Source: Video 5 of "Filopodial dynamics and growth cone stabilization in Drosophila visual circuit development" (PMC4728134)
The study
The authors culture developing Drosophila pupal eye-brain complexes in an imaging chamber and use 2-photon microscopy to follow photoreceptor growth cones and their filopodia in the intact brain, over many hours and at short intervals.

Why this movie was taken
It follows individual, otherwise wild-type R7 and R8 axons in the medulla, the second optic neuropil, where R7 is the deepest-projecting photoreceptor. The file opens with a title card and shows two experiments. (1) All photoreceptors carry membrane myr-mRFP (red); sparse R7 cells carry membrane CD4-tdGFP (green). It starts at P + 30% (percent of pupal development) and runs 18 h at 30 min intervals; red arrows mark two R7 tips. (2) R7 and R8 are both sparsely labelled with CD4-tdGFP (hs-FLP). It starts at P + 42% and runs 21 h, alternating slow (30 min) overview imaging with fast (1 min) close-ups of a neighbouring R7 and R8. The last frame is rendered in orange; the paper does not explain this colour. Scale not stated.

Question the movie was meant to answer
How do the endings of R7 and R8 axons change in shape and position while medulla layers form, and does either show directed extension?

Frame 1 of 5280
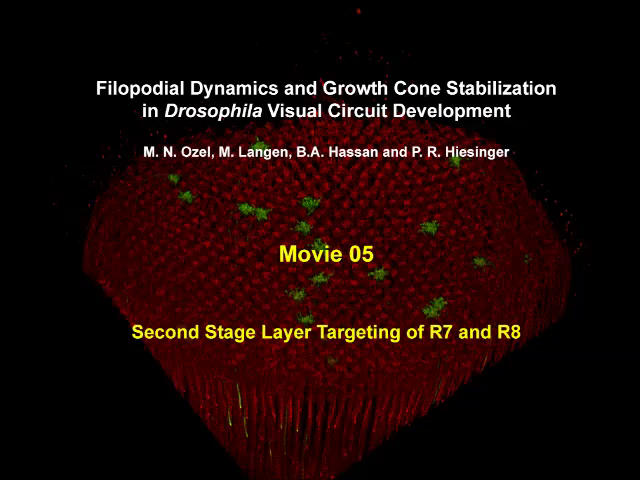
Photoreceptor axons are wiring the fly's eye to its brain. Each ommatidium (eye unit) sends one R7 and one R8 axon into the medulla, where they share a column. Other work shows that R8 arrives first and R7 then grows past it, so each pauses in its own temporary layer by early pupal life; in the adult, R8 ends in layer M3 and R7 in M6. How they cover the remaining distance is the open question. A growth cone could extend actively, led by filopodia that probe for cues, or it could stay anchored while incoming processes of other neurons thicken the neuropil around it and carry it deeper.

This title still, with no stated age, shows the map already laid out: myr-mRFP marks a regular lattice of photoreceptor terminals, probably one column per point, with axons running in parallel below it at the cut edge. The few terminals carrying CD4-tdGFP, probably R7s, are still growth cones, because their membranes spread into ragged, filopodia-fringed tufts wider than a single lattice point. Sparse labelling makes each cell's outline readable in the crowd. A single view looking onto the array cannot reveal depth or motion, so whether these endings extend remains to be tested.

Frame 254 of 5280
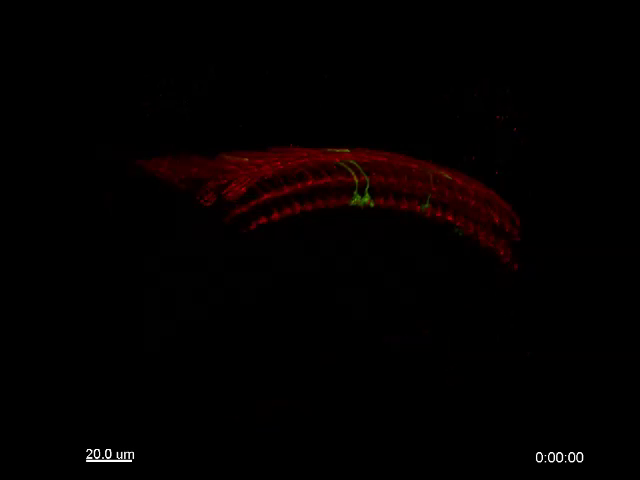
No developmental time has passed: the clock still reads 0:00:00, so turning the sample and thinning it to a slice reveals the starting anatomy at P + 30%. Photoreceptor axons sweep over the curved outer face of the medulla as a sheet, then turn inward into their columns; the earlier note's axons "below" the array are part of this outer sheet.

Inside, myr-mRFP membranes concentrate in two beaded tiers roughly 10 µm apart. The CD4-tdGFP axons pass the shallower tier, probably R8 endings, and finish in the deeper one, which supports their identity as R7s. Each thin shaft widens abruptly into a bushy growth cone, with no long process leading deeper. R7 and R8 are thus already sorted by depth. The dark space beyond R7 is probably full of unlabelled medulla neurons. The distance between tiers is now a baseline: later widening could reflect either active R7 extension or neuropil growth between them.

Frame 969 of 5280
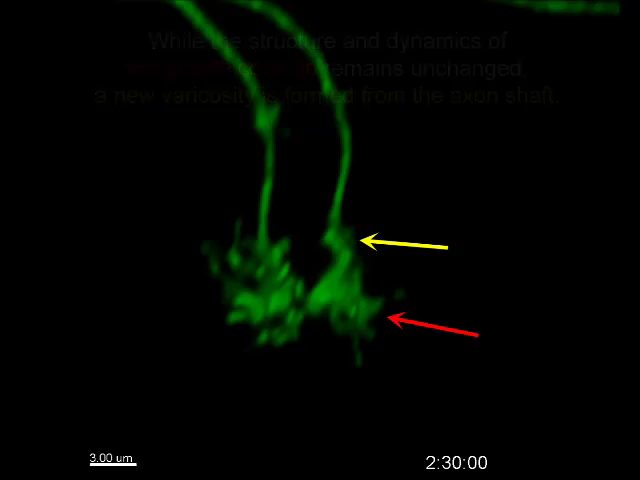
Over 2.5 h, R7 remodels the axon just behind its growth cone rather than pushing a new process deeper. In the right-hand cell, the tapering neck has become a lumpy swelling about 5 µm above the tip, which the movie's authors mark as a new varicosity. Its neighbour has also changed: its compact, triangular ending now looks taller and splits into many membrane lobes and filopodia, though no separate swelling stands out.

Both tips remain broad and ragged. A fine filopodium projects beyond the right-hand one, but no thick shaft has followed it. The tip outlines have shifted, which suggests filopodia turning over around a stable ending. Local membrane addition and actin rearrangement probably build the varicosity, perhaps in response to cues in the surrounding neuropil; stretching of the old growth cone is another possibility. With myr-mRFP hidden, tip depth cannot be measured against the layers. The movie's labels confirm the earlier R7 and R8 tier assignments.

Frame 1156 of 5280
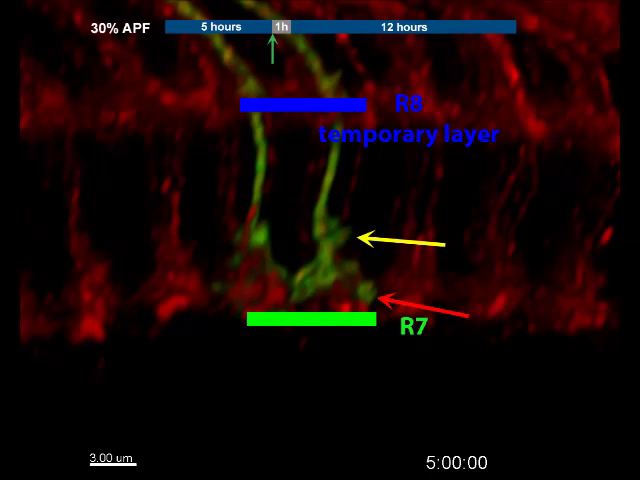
R7 keeps its ending in its temporary layer while the medulla around it has begun to thicken. At the same magnification as the start, the labelled R8 and R7 layers have moved from about 10.5 to 13.7 µm apart in 5 h, and the myr-mRFP tiers themselves widen from about 10 to 13 µm, although a small tilt of the tissue could add to this. Both R7s end level with neighbouring terminals, and no photoreceptor membrane clearly leads deeper, so this early deepening probably comes from neuropil growing between the layers.

The varicosity meanwhile matures into a distinct second compartment. In the right-hand cell, a narrow waist now separates this swelling from the spread growth cone, and the swelling has lasted 2.5 h. The distance between them, about 4-5 µm, has not grown, which weakens the stretching explanation and favours local remodelling. Its neighbour now shows a swollen shoulder at a similar depth, so the change is probably shared by R7s of this age.

Filopodia are less durable. The deep-pointing one seen at 2.5 h was gone within an hour, and a sideways one several micrometres long was present at 3.5-4 h but withdrawn by 5 h. Neither became a shaft, as expected of probing rather than directed growth.

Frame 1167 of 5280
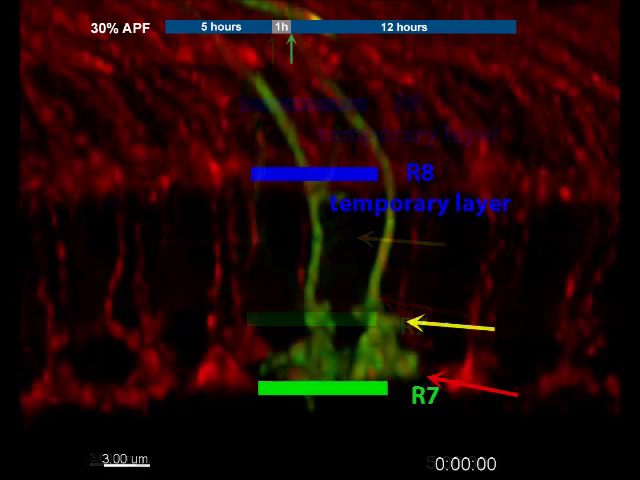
Across a gap of about one hour in the recording, R7 holds its depth while its ending stays broad and active. The clock restarts at zero, but the timeline places this at roughly 6 h after P + 30%. The whole medulla has been reframed, so the apparent inward jump is not growth: the R8 and R7 tiers shifted together and remain about 14 µm apart.

In what are probably the same two R7s, the varicosity and tip still lie about 4 µm apart in the right-hand cell, so the swelling persists without being carried away from the ending. Its narrow waist is less clear, however, and membrane lobes now bridge the two regions; my earlier "distinct second compartment" was too strong. The neighbour's ending looks fuller, though new acquisition settings could contribute. A fine process, probably an exploratory filopodium, reaches 1-2 µm beyond its base. Whether it is withdrawn or thickens into a shaft is the next test of directed extension.

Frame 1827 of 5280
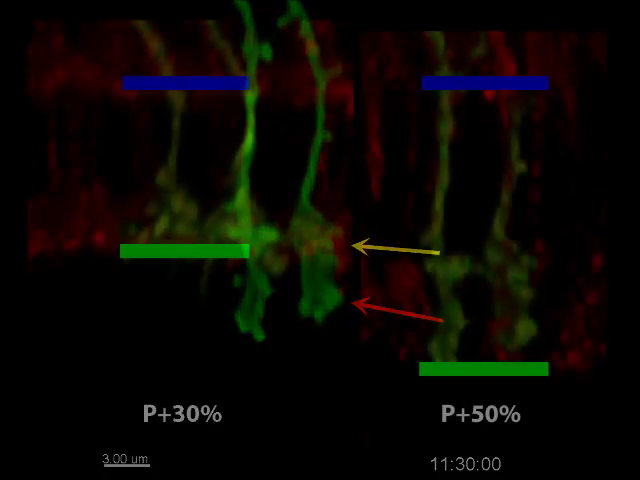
R7 endings now lie deeper relative to the R8 layer without visibly sending out a leading process. In the P + 30% and P + 50% comparison, the marked layers are about 11 µm apart, then about 18 µm; the P + 30% panel keeps the spacing seen in the live view, so the two probably share a scale. The widening that began in the first 5 h has continued, from about 14 to 18 µm since the previous frame.

The R7s take their endings along: varicosity and tip stay about 4 µm apart, while roughly 3 µm is gained between the R8 layer and the varicosity. Neighbouring myr-mRFP terminals lie at similar depth, which favours incoming neurites thickening the neuropil around anchored endings, though those neurites are unlabelled and coordinated slow advance remains possible.

The deep filopodium was gone by 4 h, another appeared below the left-hand R7 at 5.5 h and was gone by 6 h, and a sideways one at 7.5 h was gone by 11.5 h; none became a shaft. Meanwhile both bushy growth cones narrowed into taller, columnar terminals, probably consolidating within their columns, with some stretching possible. At 11.5 h a short side process joins the two R7s at varicosity level, or overlaps in projection, so sideways exploration continues.

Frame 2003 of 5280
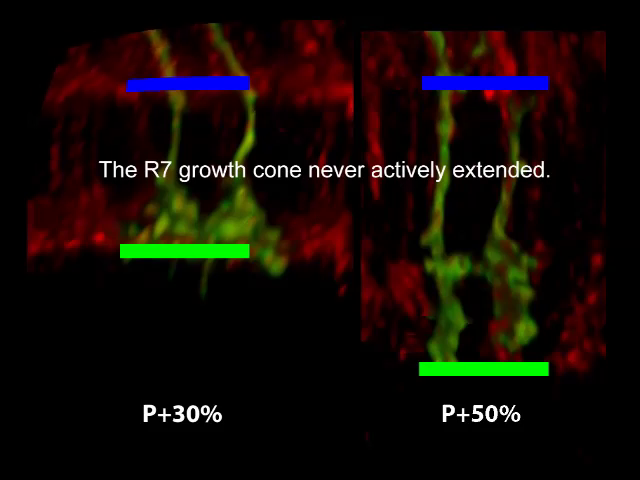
No new development occurs here; the same two ages are held side by side, and the comparison shows where R7 gained its length. The thin axon below the R8 layer and the ending itself each became roughly 3 µm longer, if the panels share a scale. R7's growth is therefore spread along the cell, not concentrated in a new process at its tip. This fits neuropil thickening both above and around the endings, with R7 probably adding membrane to keep pace as it is pulled or carried.

The fanned P + 30% growth cones still send fine filopodia about 2-3 µm past their base, whereas the columnar P + 50% endings show no clear deep ones, consistent with declining exploration.

"Never actively extended" is the authors' conclusion. The time-lapse supports it, since no filopodium was seen becoming a shaft, but these endpoints alone cannot exclude slow, gradual advance, and 30-min sampling could miss brief protrusions.

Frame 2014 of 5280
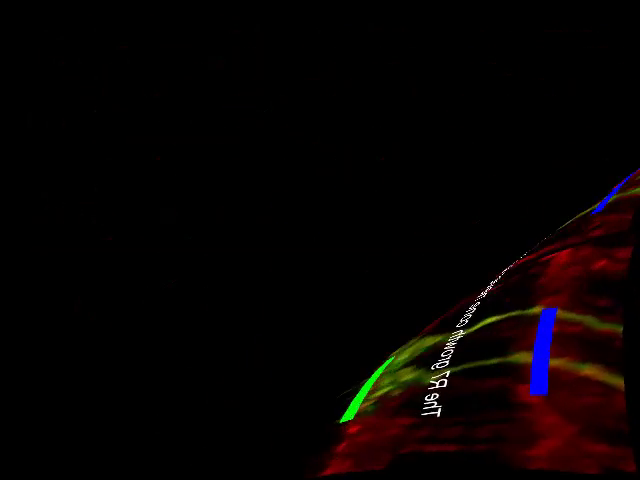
R7 and the medulla do not change here: the still P + 30% and P + 50% comparison is being turned like a page, so the bent axons and foreshortened R8-to-R7 distance come from the edit, not from growth or retraction.

The first experiment therefore ends with R7 endings that deepened relative to the R8 layer while no filopodium was seen becoming a leading shaft. It leaves two gaps: protrusions lasting less than 30 min could have been missed, and no individual R8 was followed. Sparse labelling of both cell types with 1-min imaging, as in the second experiment, can address both. If R8 extends actively while R7 is carried passively, R8 should put out a process toward deeper layers that persists and thickens instead of withdrawing.

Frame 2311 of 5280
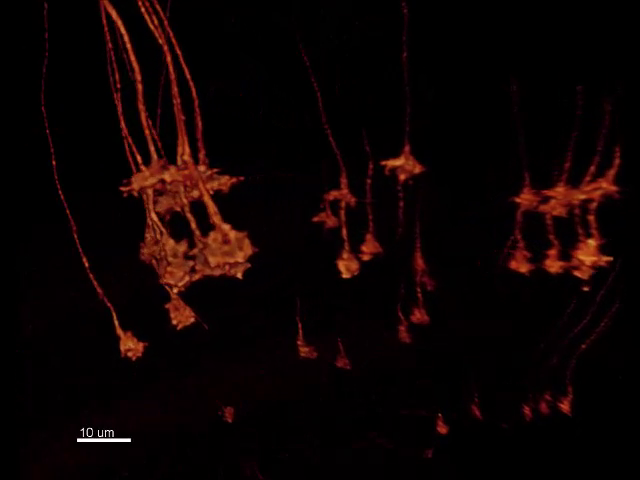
R7 and R8 now appear together as individually outlined cells in a new brain at P + 42%. Their endings do not change here, because the view only turns and moves closer. With CD4-tdGFP in both cell types, depth and shape must identify them. The shallow endings, probably R8s, spread sideways as flat, spiky plates. The deeper ones, probably R7s, are compact, ragged tufts on thin shafts, and a lone axon that passes the shallow level without swelling is probably an R7 whose R8 partner is unlabelled.

In the clearest clusters the two tiers lie about 11-14 µm apart, comparable to the first brain before its late widening, although the oblique view makes this approximate. Most shafts below the R8 plates lead to R7 endings. A faint thread beneath one isolated R8 could be an R7 axon or an early R8 process. Because R7 shares R8's column, only a new process followed back to R8 would show directed extension.

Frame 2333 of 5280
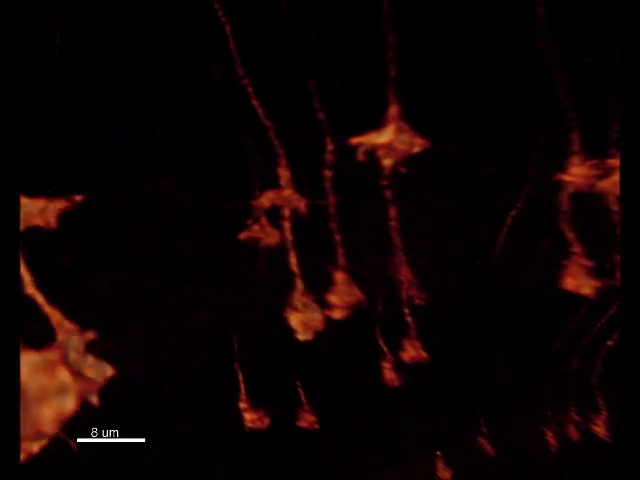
R7 and R8 do not develop over this interval; the approach to a sparsely labelled part of the same P + 42% medulla gives a baseline for individual cells. R8's ending is flat and wide: the isolated one spreads about 9 µm across, with pointed edges and short stubs, 1-2 µm long, on its deep side. In the neighbouring group, a shaft passes the R8 level and ends about 13 µm deeper in an R7 tuft only 4-5 µm wide. R8's membrane is thus concentrated within its layer, and one fine sideways filopodium reaches toward the adjacent R7 axon, though contact cannot be judged in projection.

The faint thread below the isolated R8 starts at the deep face of its plate and seems to continue into a deeper ending, but the two were separate before the view turned, so they may simply overlap. The thread could be a long filopodium of this R8 or an unrelated R7 axon, so how far R8 explores in depth is still open. A thread that ends freely, moves with the plate, persists and thickens would be the evidence for directed extension.

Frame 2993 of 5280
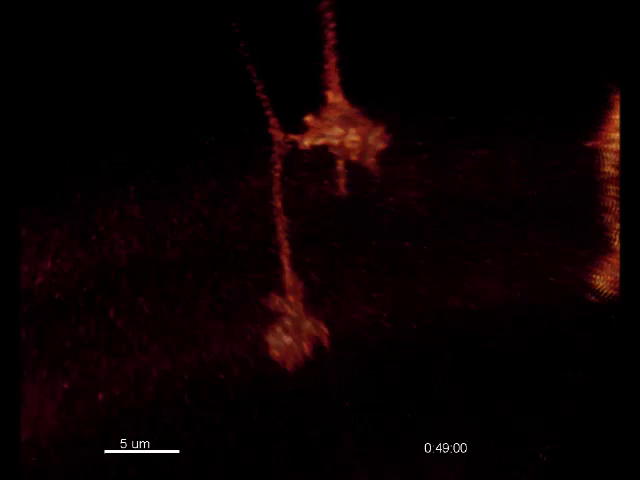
R8 is probing the deeper neuropil and pulling back, with no lasting growth yet. The thread left unassigned is R8's own filopodium: it ends freely and shortens toward R8's base, and the movie's authors describe a single R8 filopodium reaching deeper layers.

The withdrawal comes in steps. The filopodium holds about 8 µm, nearly reaching R7's level, for the first 10 min, then loses half its length in about 6 min, roughly 0.7 µm/min. It pauses near 4 µm until about 35 min and creeps back to just over 2 µm by 49 min. R8-to-R7 spacing stays near 15 µm, so tilting or tissue movement does not explain the loss. Actin disassembly and retrograde flow probably withdraw it, perhaps because it met no stabilising cue. Other live imaging found that many R8s make repeated excursions and retractions at rates reaching 1 µm/min before settling [PMC5108592].

A second, shorter filopodium appears on R8's deep face at 37 min, reaches about 3 µm and is gone by 49 min. R8's plate also draws in its far points, and its thin sideways process loses R7's axon at about 43-47 min before meeting or overlapping it again. R7 reshapes its lobes but holds its depth. R8 thus makes a deep probe that R7 lacks here, but one withdrawal shows exploration, not directed extension.

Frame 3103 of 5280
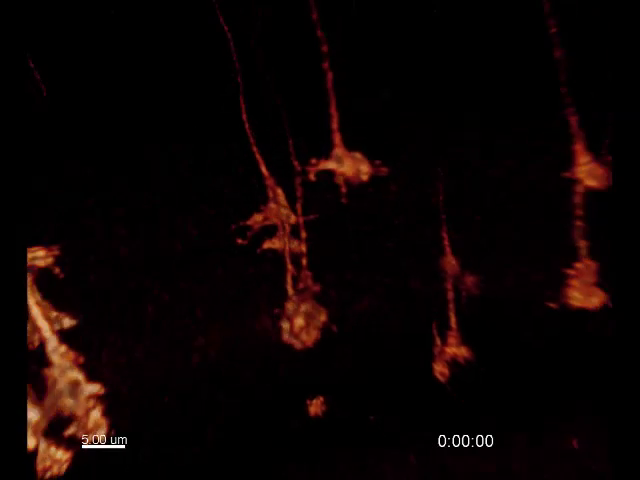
R8's retraction stalls before the deep filopodium is fully lost. A stub about 2-3 µm long remains below the plate from 49 to 59 min, becoming briefly more ragged around 53 min but never regaining its initial 8 µm reach. Actin assembly at its tip may now roughly balance retrograde flow. R8 therefore keeps a small deep-facing process that could be re-extended. Its sideways process pulls just short of R7's axon at about 55-57 min and faintly meets or overlaps it again by 59 min, so any contact there is intermittent rather than fixed. R7 reshapes its lobes without sending out a deep shaft.

The clock then restarts for a slower recording, and R8 still bears a similar stub. The R8-to-R7 spacing now reads about 18 µm, but the R8 plate and R7 tuft also read larger, so a scale or view difference is likelier than sudden neuropil growth.

Restored neighbours show the same two-tier arrangement. A second shaft, below another R8-like plate, runs to the tracked R7 ending; it could be an R7 axon or an R8 process, since the cells overlap.

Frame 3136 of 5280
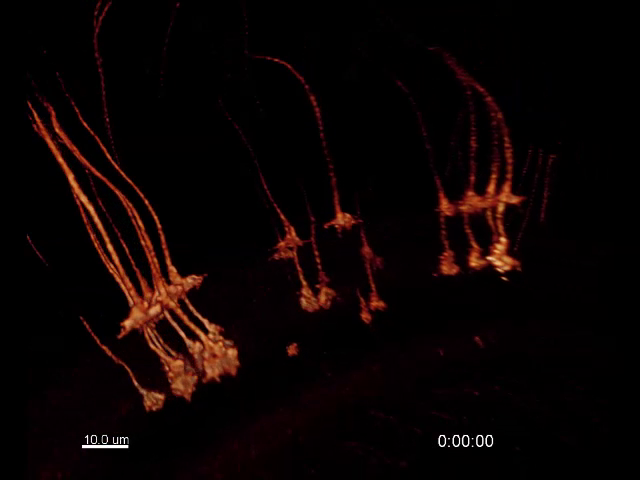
No developmental time passes, since the clock stays at 0:00:00, but pulling back and turning the medulla shows how the R7s and R8s are arranged at the start of the slower recording. What looked like one large R7 tuft separates into two neighbouring endings, each at the tip of its own shaft. The second shaft I left open is therefore almost certainly an R7 axon, not an R8 process.

My 18 µm spacing also joined cells in different columns across a sloping medulla. R8 and R7 endings in the same cluster lie about 13 µm apart here, and about the same farther along, so nothing suggests sudden neuropil growth. That is the better baseline.

The isolated R8 has no labelled R7 directly beneath it, which makes it a clean test cell: a new thick process under its plate could be traced back to it. At the start, no labelled R8 clearly sends such a shaft, and R7s show none beyond their endings.

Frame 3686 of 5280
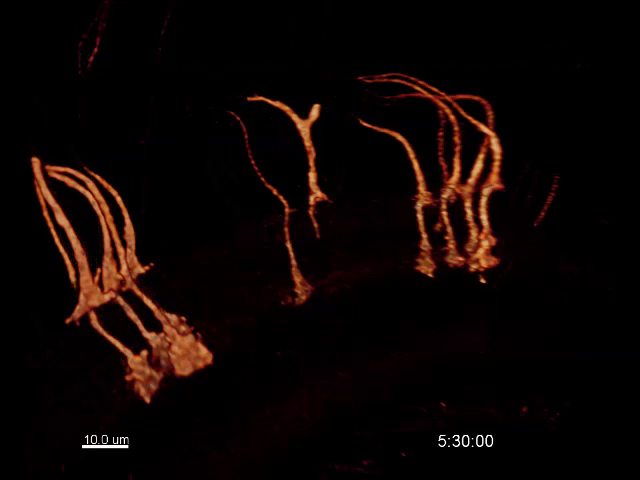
R8 has put out a deep process again after further failed or partial attempts, and this one is substantial. At 0 h the isolated R8 was a flat plate about 7 µm wide with only short stubs below. A faint process reached about 5 µm at 1 h, a stub of about 4 µm remained at 3-3.5 h, and a longer process reached about 6 µm at 4 h and 7 µm at 4.5 h, dipped slightly at 5 h and stood near 8 µm at 5.5 h, ending freely above R7's level. R8 thus reaches its new length through repeated extension and partial withdrawal, as in other live imaging [PMC5108592], not in one smooth advance. Meanwhile the plate narrows to about 4-5 µm, and other R8 endings lose their flat, spread outlines, suggesting that membrane and actin are redirected from sideways probing into deep processes. Neighbours removed from view at the end have not died.

R7 shows no comparable leading process. In the far cluster, R8-to-R7 spacing rises from about 13 to 15-16 µm while R7s keep ragged endings, consistent with the authors' view that R7 elongates as the distal medulla expands.

R8's earlier probe also reached 8 µm, so persistence remains the test; brighter labelling everywhere makes thickening unreliable.

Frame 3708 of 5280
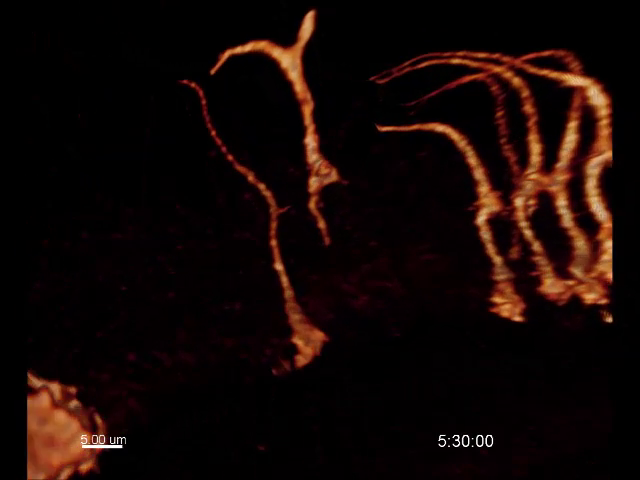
No developmental time passes, since the clock stays at 5:30. Moving closer reveals more of how R8 extends. The isolated R8's deep process measures about 7-8 µm at the finer scale and ends freely. It is slender and uneven and lacks a broad growth cone at its tip, while the plate above still carries a pointed sideways projection. R8 therefore appears to send a narrow leading process ahead while its original ending stays at the temporary layer. Actin-driven protrusion could start this, with microtubules entering later if it is stabilised, but neither is labelled.

In the neighbouring cluster, a dim process also ends in a small swelling roughly halfway from the R8 level to the R7 endings. It may belong to the dim axon above, which would make it a second extending R8, though overlap obscures the connection.

The nearby R7 instead keeps a continuous shaft to a broad, ragged ending, with no leading process. Whether R8's process persists still needs later times.

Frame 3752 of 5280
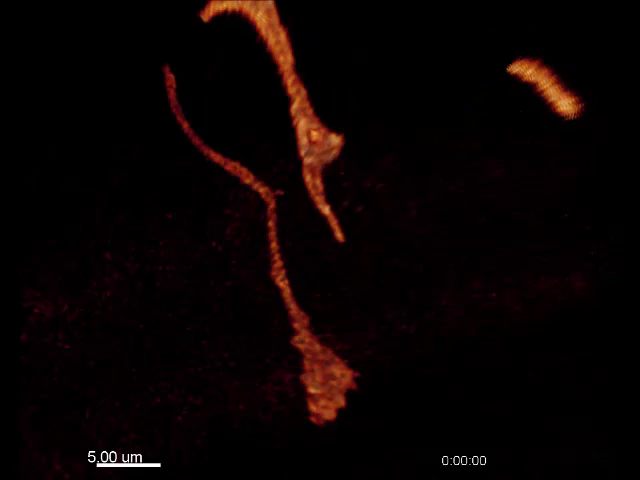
R8 has kept its deep process across an unrecorded gap into the new fast recording, whose clock restarts at 0:00:00. Allowing for the finer scale, the process is still about 6.5-7 µm long and ends freely well above R7's ending, so it has neither advanced clearly nor collapsed. Its base now looks broader and tapers smoothly to the tip, and the plate's sideways point is blunter. R8 may be committing membrane and cytoskeleton to one stabilised branch, although different acquisition settings could also thicken and smooth it. The absent neighbours lie outside the smaller field and have not been lost.

R7's ending is a compact club about 4 µm wide and 6-7 µm long, without the fine processes that fringed its base at 5.5 h. It still sends nothing deeper.

R8's earlier 8 µm probe halved within 25 min at 1-min sampling, so this recording offers a matched comparison: a stabilised process should hold its length.

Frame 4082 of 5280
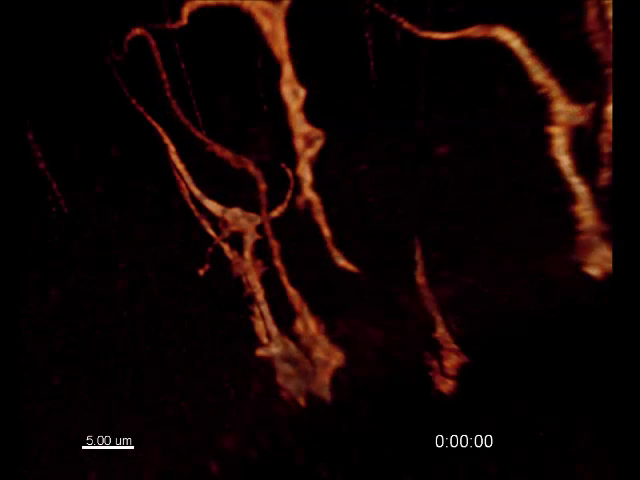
R8 is now actively extending, in two bursts. Its deep process gains about 2 µm in the first 6 min, then wavers within about 1 µm until 45 min instead of halving as the earlier probe did. Between 45 and 54 min it advances again by roughly 2.5-3.5 µm, so that its tip lies about 12-13 µm beyond the plate, and by 59 min the tip has forked. R8's plate and R7's ending move much less than the tip during these bursts, so neuropil expansion, which added only micrometres over many hours, cannot explain them. The tip also splays briefly at 33 min. Fluctuation and branching at the tip of a process that does not collapse suggest local actin-based exploration on a stabilised branch, perhaps supported by microtubules.

R7 sprouts short projections and bends its deepest lobe sideways, but sends no leading process deeper.

The clock then restarts for the next slow recording. R8 keeps its long process, now with a single pointed tip and still ending above R7, and several swellings mark its axon, including one near the process base. In the restored neighbouring cluster, another R8 plate also appears to send a thick process downward, though overlapping R7 shafts obscure its end.

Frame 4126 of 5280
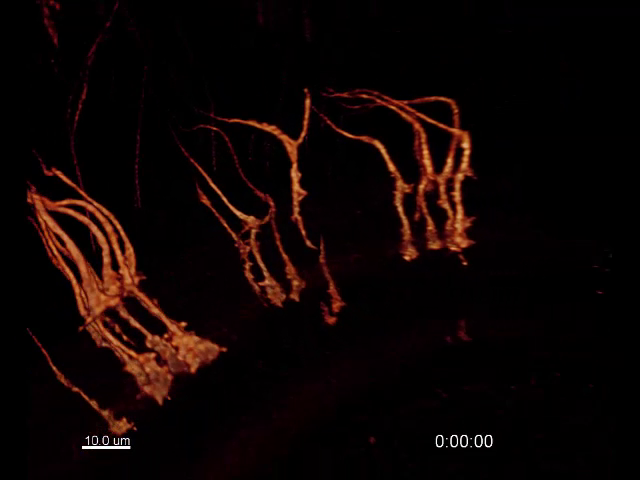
The medulla does not develop here, because the clock stays at 0:00:00; widening the view shows that deep extension is probably shared by other R8s. In the far cluster, a slender process leaves the R8 level beside an R7 shaft and appears to end freely about 6-7 µm deeper, short of the R7 endings. It is probably a second extending R8, although overlapping axons obscure its origin.

The isolated R8 still ends freely, and the lone R7 shaft near its tip shifts relative to it as the view changes, so they are probably separate cells. Two axon arms meet above this R8. One may belong to another photoreceptor, so the upper swellings cannot all be assigned to R8.

R7s keep broad endings, but a short, faint process lies just beyond one in the far cluster. It could be an R7 filopodium or another cell's fragment; only persistence and thickening would suggest directed R7 growth.

